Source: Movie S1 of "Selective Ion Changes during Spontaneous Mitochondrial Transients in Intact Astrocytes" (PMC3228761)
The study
The authors use fluorescent probes to follow ion levels, electrical potential and superoxide production in single mitochondria of living mouse cortical astrocytes in primary culture, without external stimulation.

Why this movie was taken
It is part of the basic description of matrix pH in resting cells. Astrocytes were transfected with MitoSypHer, a genetically encoded pH sensor targeted to the mitochondrial matrix (green; signal excited at 490 nm rises as the matrix becomes more alkaline). Mitochondria appear as rod-like structures, and nuclei are dark. Single panel, widefield fluorescence microscopy with a 40x oil objective, low excitation light, cells superfused at 35 °C. The paper measures pH from the 490/420 nm excitation ratio; whether the movie shows one wavelength or the ratio is not stated, though it looks like a single green channel. 101 frames; no clock or scale bar is visible in the frames shown, and the frame interval is not given.

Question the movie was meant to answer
In unstimulated astrocytes, does the matrix pH signal stay steady or change over time, and how does it compare between mitochondria?

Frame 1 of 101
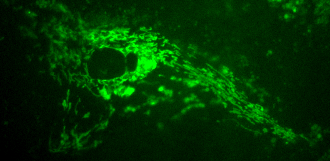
This resting cortical astrocyte carries MitoSypHer in its mitochondrial matrix, so the labelled threads are the organelles themselves, each with its own proton balance. Respiratory complexes pump protons out across the inner membrane, making the matrix alkaline and the membrane potential negative inside. Protons return through ATP synthase, phosphate and cation exchangers, and leak. Matrix pH reflects the balance of these fluxes, and the experiment asks whether that balance stays constant in each mitochondrion when nothing is stimulating the cell.

The sensor appears well targeted: the nucleus is dark, and mitochondria crowd around it as short rods and tangled threads. A smaller dark compartment beside the nucleus, separated by a thin labelled seam, may be a nuclear lobe or a vacuole. In the long process, rods lie parallel to its axis, probably aligned along microtubules, as in other astrocytes. Most are thin and elongated rather than swollen, which argues against gross damage.

Signal differs between regions and is strongest in the perinuclear clump, but one frame cannot rank pH: sensor amount, cell thickness, focus and saturation also contribute. A brief change in one rod while its neighbours hold steady would be more informative.

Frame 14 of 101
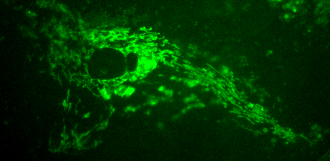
A few mitochondria in this resting astrocyte have become abruptly more alkaline, while the population around them holds its proton balance steady. A short, isolated mitochondrion between the nucleus and the branched periphery jumps at frames 7-8, peaks within two frames about 39% above its resting MitoSypHer signal, and then starts to fall slowly. Its position and outline do not change, so movement or focus is an unlikely cause: proton extrusion has probably outrun re-entry inside one organelle.

A group of short mitochondria at the outer edge of the perinuclear network follows from about frame 11 and is at its peak now, up by roughly 20-40%. Its separate pieces rise within a frame or two of each other, which suggests that they are electrically or physically connected. One spot in the process had already risen at frames 3-6.

In HeLa cells the same sensor shows spontaneous matrix alkalinizations with abrupt onset and slower recovery, each coinciding with a drop in membrane potential (PMC3981180). These events have the same asymmetric form, although voltage is not reported here. The saturated perinuclear clump could hide others.

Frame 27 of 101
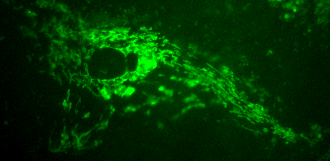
The alkalinized mitochondria are returning toward their resting matrix pH. The group at the edge of the perinuclear network loses half its rise by about frames 19-20 and by now has mostly fallen to or below its starting signal. The spot in the process also passes its half-way point near frame 19. The isolated short mitochondrion recovers more slowly, reaching half at frame 24 and still standing a little above rest. Rise took a few frames and recovery many more, so protons probably re-enter gradually through ATP synthase, phosphate transport and leak once the trigger has passed. The different rates suggest that each organelle, or connected group, resets on its own.

The fall in place, without the organelles moving away, supports a transient change of pH over a lasting shift. The edge group's final level below its start could reflect a small change of focus or shape as well as slight acidification.

The remaining network and the aligned rods of the process keep a nearly constant MitoSypHer signal. These transients are therefore confined to single mitochondria or small groups, and the cell as a whole does not drift toward acid or alkaline.

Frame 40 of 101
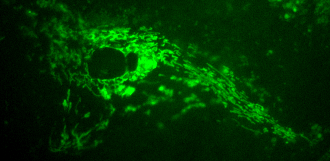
Another mitochondrion, or a tight cluster of them, has flashed alkaline in the clump just outside the nucleus, on the side facing the branched periphery. Its MitoSypHer signal jumps between frames 31 and 32 to about 50% above rest, the largest total rise so far, and is still high now. A rise completed within about one frame fits a sudden shift in the proton circuit better than a gradual change in metabolism. A voltage drop would do this: it lowers the back-pressure on the respiratory chain, which then pumps faster and makes the matrix more alkaline. That is how such flashes have been explained in HeLa cells (PMC3981180); this movie does not report voltage.

The neighbouring lobe of the same clump dims over this interval. The clump's total signal still rises, so the flash is not simply sensor moving from one lobe to the other, but the dimming itself could be acidification, movement or focus.

The isolated short mitochondrion that flashed earlier is almost back at its resting level. Rods and threads elsewhere keep their signal, places and shapes, so nothing suggests general acidification, marked bleaching, swelling or fragmentation.

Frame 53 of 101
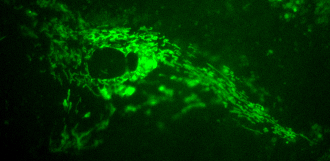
The isolated short mitochondrion flashes alkaline a second time. Its MitoSypHer signal jumps between frames 49 and 50 to about 41% above rest, close to the 39% of its first flash, with the same outline and position. The organelle had therefore recovered fully enough to repeat the response, which argues against damage or lasting collapse. The earlier flash in the clump beside the nucleus has meanwhile lost more than half its rise.

A cluster near the far end of the process also brightens, from about frame 49 to 52, and stays bright. This is probably another alkalinization, but it is less certain because the cell shifts slightly in focus at frames 50-51. That shift explains why the branched mitochondria in the periphery, and some scattered ones nearer the process, look fainter: their outlines blur while the total signal of the branched group stays the same, so it is not acidification. Blurring cannot explain the isolated mitochondrion, which brightens one frame before most of the softening and keeps its size.

Most other mitochondria hold their signal. Steady pH describes the population, while single organelles depart from it at separate times.

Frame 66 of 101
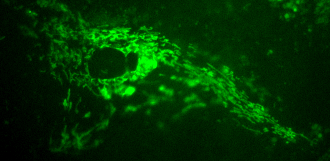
The isolated short mitochondrion is recovering from its second alkaline flash, and that recovery is the dimming seen here. Its MitoSypHer signal passes half-way near frame 59 and is now close to rest, without going on to an acid fall. This recovery is faster than the first, about 9 frames to half against about 15, so re-entry or the return of the driving force differs from one flash to the next even in the same organelle.

The clump beside the nucleus has also returned to its resting level or slightly below, whereas the cluster near the far end of the process stays bright throughout. If that plateau is a pH change, the organelles there are holding a more alkaline matrix for far longer than the others; a share of the rise could still come from the slight change of focus when it began. A small region farther back in the process also rises by roughly 15%, close to the smallest change that stands out.

One short mitochondrion at the edge of the perinuclear network shifts its place slightly, with signal gained on one side and lost on the other. The rest of the network keeps its arrangement and signal, with no spreading acidification, swelling or fragmentation.

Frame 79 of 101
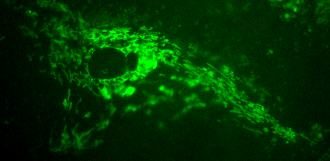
A pair of short mitochondria hugging the nucleus, on the side away from the process, flashes alkaline. MitoSypHer signal jumps at frames 67-68, peaks near frame 70 about 70% above rest, and has lost roughly half the rise by now. A smaller neighbour rises at the same time by about 40%, while most surrounding threads do not, so the change is shared by only a few organelles that may be connected.

The cluster near the far end of the process takes a further step up at frames 71-74 and then begins to fall. The optical focus does not step at that moment, which strengthens the case that at least this part is a real change in matrix pH. The isolated mitochondrion remains at rest.

In HeLa cells each such pH rise mirrored a fall in membrane potential (PMC3981180): the chemical part of the proton-motive force grows as the electrical part shrinks, so the drive for ATP synthesis is partly preserved. Something similar probably happens here, but it needs a voltage dye to confirm. Rods and threads otherwise keep their shapes and neighbours, and the saturated clump remains uninformative.

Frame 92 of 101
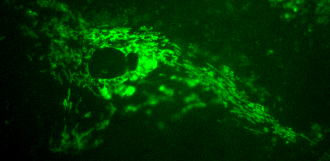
Threads along the edge of the nucleus and in the adjoining clump, on the side facing the branched periphery, have just become alkaline together. Several pieces rise at frames 90-91 by about 15-30% and are near their peak now. They form an almost continuous track about a third of the nucleus's width, and start within a frame or two of each other. A signal that travels this way probably passes through fused or touching mitochondria. In HeLa cells, flashes cover connected groups and spread farther when mitochondria are made to elongate (PMC3981180).

Two earlier changes meanwhile reverse. The pair of mitochondria on the other side of the nucleus returns to rest, and the cluster near the far end of the process passes its half-way point near frame 86 and falls close to its earlier level. That return in place favours a long-lasting alkalinization there over a permanent focus change.

Most other mitochondria keep their signal and relative brightness. Lasting differences between regions could come from matrix pH, sensor amount, thickness or focus, which one channel cannot separate. The transients are easier to read, because each organelle serves as its own reference.

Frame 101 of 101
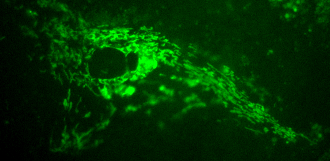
The pair of short mitochondria beside the nucleus, which had recovered from its earlier flash, alkalinizes again as the recording ends. MitoSypHer signal jumps at frame 94, peaks near frame 97 at about half the height of the first flash, and is already falling. The threads that became alkaline together at the nuclear edge are still raised but declining. A smaller second response so soon after the first may mean incomplete recovery, a smaller trigger or a smaller share of the group taking part.

In the last few frames several small spots in the perinuclear network also brighten while a few neighbours dim. The recording stops before any recovery, and slight movement or focus could do this, so they should not be counted as flashes.

The movie thus shows two things at once: proton extrusion and re-entry stay matched across the population, yet single mitochondria and small groups break that balance abruptly, one site after another, and then restore it without any stimulus. The cause is not visible here; brief falls in membrane potential, answered by faster pumping, are the likeliest from other work. Their pH size, and whether resting mitochondria share one pH, need the 490/420 nm ratio and calibration.

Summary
In this resting astrocyte, the respiratory chain pumps protons out of the mitochondrial matrix, and ATP synthase, ion carriers and leak let them back in. MitoSypHer reports the resulting matrix pH. The pooled signal of unsaturated mitochondria stays within about 2% over 101 frames, so these fluxes are matched across the population.

Single mitochondria and small groups repeatedly break that balance. The clearest alkaline transients begin at frames 7 and 50 (the same isolated short mitochondrion), about 11 (a group at the edge of the perinuclear network), 32 (a cluster beside the nucleus), 67 and 94 (the same pair hugging the nucleus) and 90 (linked threads at the nuclear edge). Most rise within one to a few frames, by about 15-75% of the local resting signal, and the completed ones take roughly 5-20 frames to fall half-way back. A cluster near the far end of the process stays bright much longer, from about frame 50 to the mid-80s; a spot in the process rises briefly at frames 3-6.

A slight focus change at frames 50-51 blurs the branched peripheral mitochondria without lowering their total signal, and they regain only part of their sharpness. The network shows no general swelling or fragmentation. Real times are unknown because the frame interval is not given.

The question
Matrix pH is steady for the population but not for each mitochondrion. Spontaneous, mostly asynchronous alkaline transients occur at several sites, each surrounded by mitochondria that hold steady. The same search for abrupt, recovering falls found almost none, so the departures are one-sided. The isolated mitochondrion keeps its position and outline through both flashes, which rules out simple movement. In HeLa cells such flashes coincide with falls in membrane potential and are explained as faster pumping that partly preserves the proton-motive force (PMC3981180). That link is not reported here.

Mitochondria therefore differ in their activity: most never flash visibly, while at least two sites flash twice. Whether their resting pH differs remains unanswered, because sensor amount, thickness and focus also set brightness. The 490/420 nm ratio with calibration is needed for that and for the size of each transient. The saturated clump could hide more events.

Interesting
1. Two sites flash twice. The isolated mitochondrion reaches almost the same height each time (about 39% and 41%) but recovers faster the second time; the pair at the nucleus responds about half as strongly. Confidence is high for the repeats, low for the cause. Simultaneous ratio imaging and a voltage dye would show whether the trigger or the pumping differs.

2. Some flashes are shared. The pieces of the edge group at frame 11 and of the nuclear-edge threads at frame 90 rise within a frame or two of each other. They may be fused, or touching and electrically coupled. Confidence is high for the shared timing, low for the mechanism. Matrix photoactivation, and loss of OPA1 or Drp1, would separate these.

3. A thin mitochondrion beside the far process keeps its main length until about frame 70, then its end nearer the nucleus withdraws by about a fifth of its length. It may be retracting, sliding toward the tip or tilting out of focus. Confidence is moderate for the change, low for its cause. Z-stacks with a pH-insensitive matrix marker, with and without nocodazole, would help.

4. A smaller dark compartment persists beside the nucleus, behind a thin labelled seam. It could be a nuclear lobe, a second nucleus or a vacuole. Confidence is high that it persists, low in its identity. DNA and nuclear-lamina staining would decide.

